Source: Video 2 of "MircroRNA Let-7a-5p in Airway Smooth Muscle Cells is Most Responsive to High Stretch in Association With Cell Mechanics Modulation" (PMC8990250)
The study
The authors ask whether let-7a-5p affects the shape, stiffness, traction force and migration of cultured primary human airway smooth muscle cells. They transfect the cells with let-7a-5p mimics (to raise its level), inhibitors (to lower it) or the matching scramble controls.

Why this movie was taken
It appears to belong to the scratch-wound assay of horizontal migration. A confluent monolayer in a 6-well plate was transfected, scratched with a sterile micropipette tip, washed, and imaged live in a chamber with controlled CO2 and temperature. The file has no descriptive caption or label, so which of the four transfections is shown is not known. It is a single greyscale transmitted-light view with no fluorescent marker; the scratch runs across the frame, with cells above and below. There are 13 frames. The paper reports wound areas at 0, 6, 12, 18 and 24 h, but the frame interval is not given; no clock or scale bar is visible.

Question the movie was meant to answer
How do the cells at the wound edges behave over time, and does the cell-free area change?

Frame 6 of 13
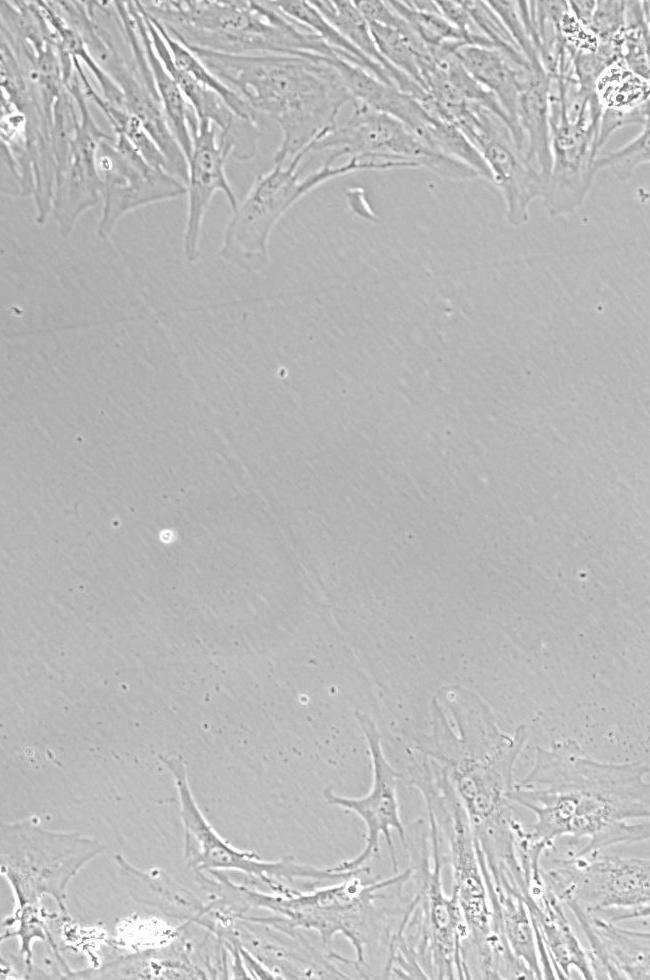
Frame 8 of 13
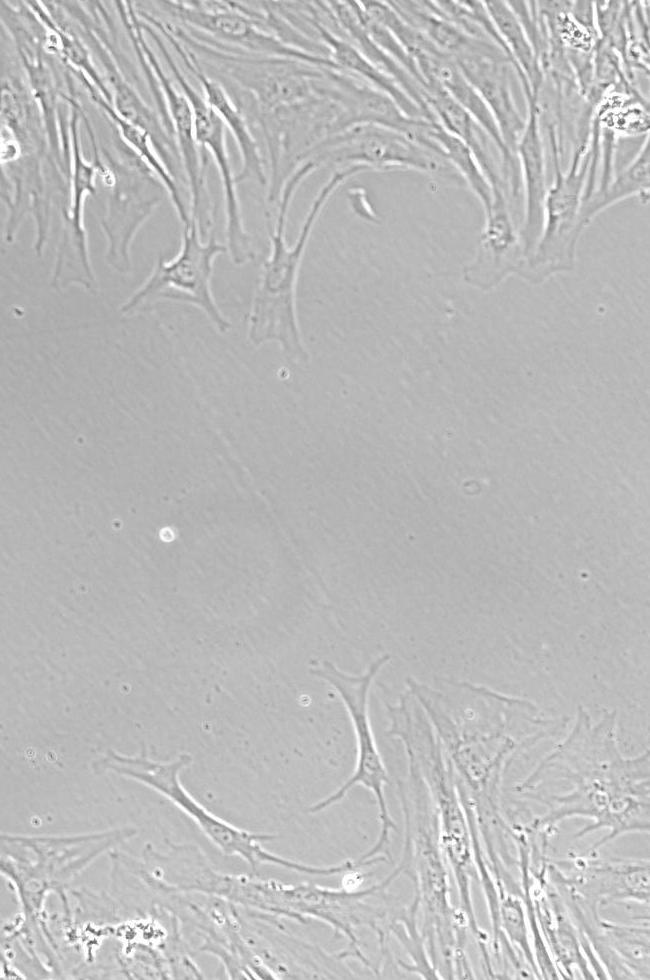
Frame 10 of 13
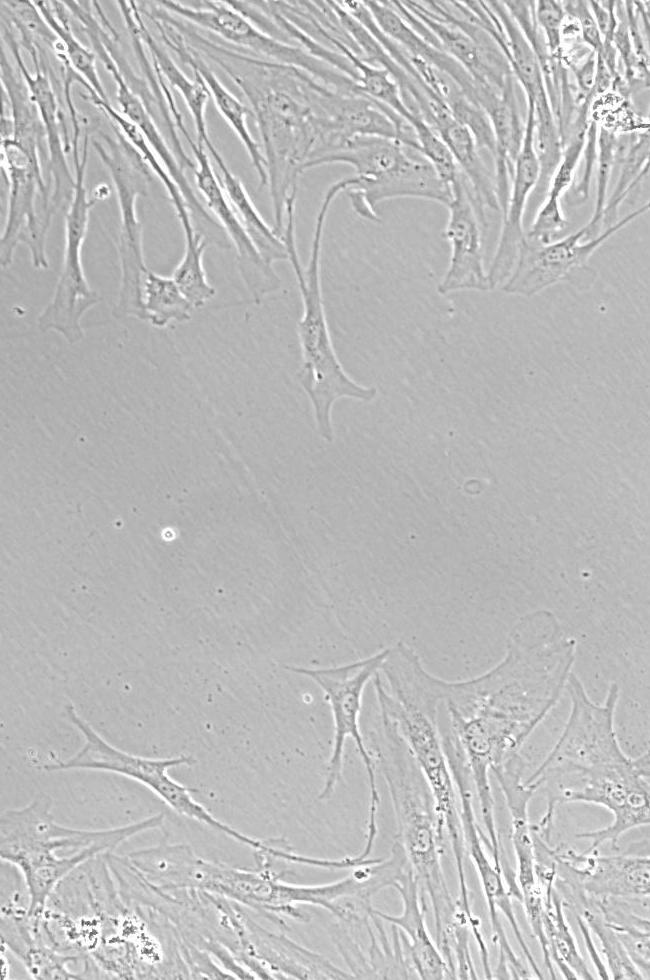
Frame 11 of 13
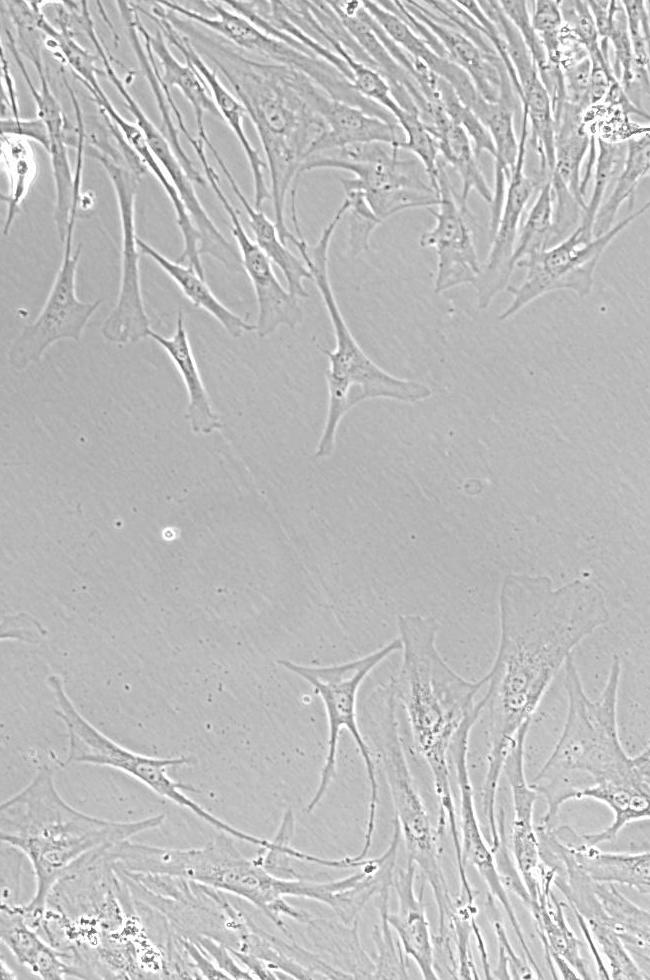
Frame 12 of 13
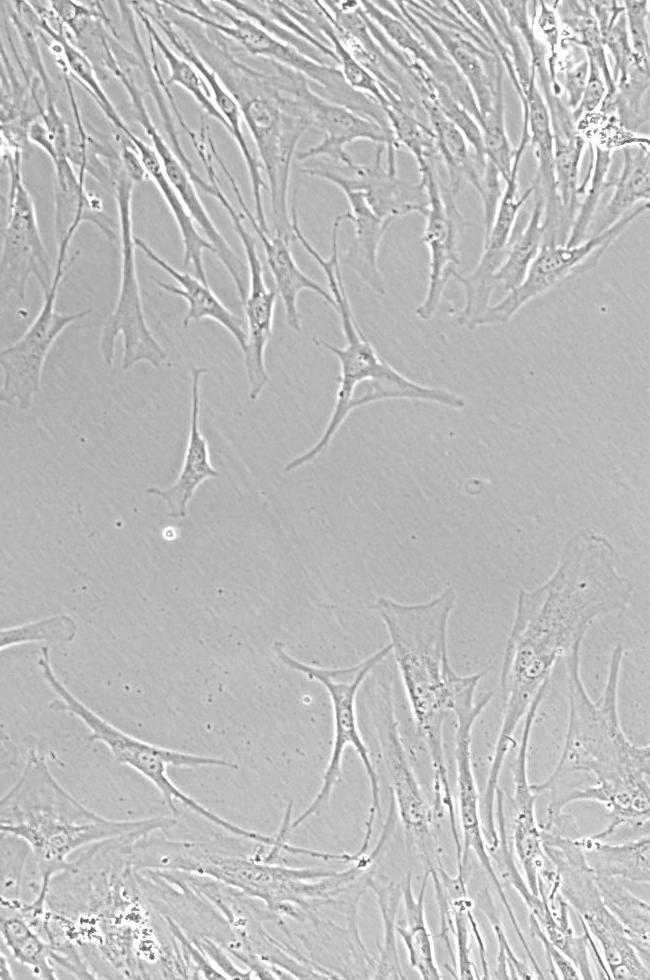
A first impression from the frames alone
A front cell reaches its most stretched shape just before it probably divides. Seen: in frame 9 this cell spreads two long opposed arms along the wound with one visible nucleus between them. By frame 10 both arms are gone and two compact, ruffled, granular lobes occupy the place, and by frame 11 two slender nucleated cells are there. Known from epithelia: stretch can push waiting G2 cells into mitosis. Inference: tension at the free edge may help trigger division here, so the pulling phase and the cell cycle could be linked. Chance timing is equally possible with one event, and rounding falls between frames.

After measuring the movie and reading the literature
A stretched wound-edge cell divides; cause untested
One smooth muscle cell at a wound edge spread two long arms and then almost certainly divided, but four similarly long cells that could be followed did not divide in the frames left, so these movies give no good evidence that stretch triggers division and cannot rule it out.

The test that the idea needs, comparing mitotic entry in stretched and unstretched cells with a cell-cycle and force readout, cannot be run on these movies. What follows is shape and counts only.

The description is right. One cell at the upper wound front, with a single round nucleus, spans about 102 px in frame 7, 109 px in frame 8 and 197 px in frame 9. In frame 10 both arms are gone and two ruffled lobes lie about 29 px apart; in frame 11 two slender nucleated cells occupy the site, nuclei about 66 px apart, and one later crosses into the gap. The touching neighbour keeps its own nucleus further back, drift is under 2 px and no frames repeat. I infer a division, about 93% likely, although rounding and chromosomes were not seen.

Whether stretch had any part is another matter. Of the cells I marked at 184 px or more, 4 of 4 with at least one later frame stayed single: two in Video3, one in Video1 and the upper neighbour in this movie. So a long shape did not by itself lead to division over the 1-4 frames available. The group was picked for length, only two reached 197 px, and one tip is uncertain. Cells not waiting to divide would not be expected to respond, so this does not refute the idea.

Some measurements lean the other way. Two of three measured mothers lengthened before division: this one, and one in Video3 (149 to 180 px, tips uncertain where cells overlap). The third, also in Video3, shortened from 146 to 126 px. A further probable division, one row back in this movie, came from a cell without two arms, but it was already a long spindle and so says little.

The best account is an ordinary one: a migrating cell spread widely, entered mitosis in the unsampled interval, retracted and divided. That long cells in culture retract strongly to divide is reported in endothelial cells (PMC7619237); fast separation of newborn mesenchymal cells is too (PMC10553821). Large late-cycle cells simply being wide is a second possibility.

In the source paper I read passages of the text, Figure 4 and Tables 1-3. They give migration distance and cell counts, not dividing wound-edge cells. Supplementary Figure S5 was unavailable. The event is real but commonplace, and its cause is untested.

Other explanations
Stretch or edge tension promotes mitotic entry: order of events in 2 of 3 measured mothers fits. Against: 4 of 4 followed long cells did not divide in 1-4 frames, so a long shape is not enough by itself over that time; cells not waiting in G2 would not be expected to respond, so this does not refute it. About 8%, given division.
Common cause (cells late in the cycle are large and well spread, so tend to be wide): compatible with the same counts. PMC6122981 (abstract) reports adhesion area rising from G1 to S, but adhesions being lost before division. About 17%, given division.
Not a division: retraction beside a neighbour's cell body. Against: neighbour's nucleus stays behind and two nucleated cells follow. About 5%.
Cytokinesis of an already binucleate cell, or death: one nucleus in frames 7-9, healthy migrating cells after. About 2%.

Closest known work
Nearest opened: PMC7619237. Same: highly elongated cells in culture retract more to round up for mitosis. Differs: endothelial cells; shape governs the mode of division, not its timing. What is left as new is only one airway smooth muscle example of an elongated cell dividing at a wound edge.
PMC10553821 (opened): newborn mesenchymal cells separate and migrate fast for about 3 h, faster in stretched skin. Differs: concerns daughters, not mitotic entry.
PMC10530101 (opened): restates that stretch promotes mitosis through Piezo1 and ERK; no single wound-edge smooth muscle cell.
PMC13624502 (opened): Piezo1 and imposed stretch in human airway smooth muscle, with bulk proliferation assays.
PMC6122981 (abstract only): adhesion area through the cell cycle.
PMC5104517 (abstract only): strained MDCK cells accumulate in S/G2 but do not divide without more beta-catenin activity.

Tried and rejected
Counting mitoses by bright blobs failed: debris and heaped cells dominate. Ruffled or refractile pairs were sought by eye instead. First tip marks for the mother were misplaced. In my first draft I used three weak counterexamples, now withdrawn: the Video1 T-shaped cell (131 to 122 px) and lower Y-shaped cell (prongs 118 px) never matched 197 px, and the second-row mother was a long spindle. The upper neighbour's 230 px is the last frame and has no follow-up. A Video1 bright cluster (frame 10) and a Video4 rounded cell (frame 12) were not called. Searches found no direct match for stretch-triggered mitosis in wound-edge smooth muscle.

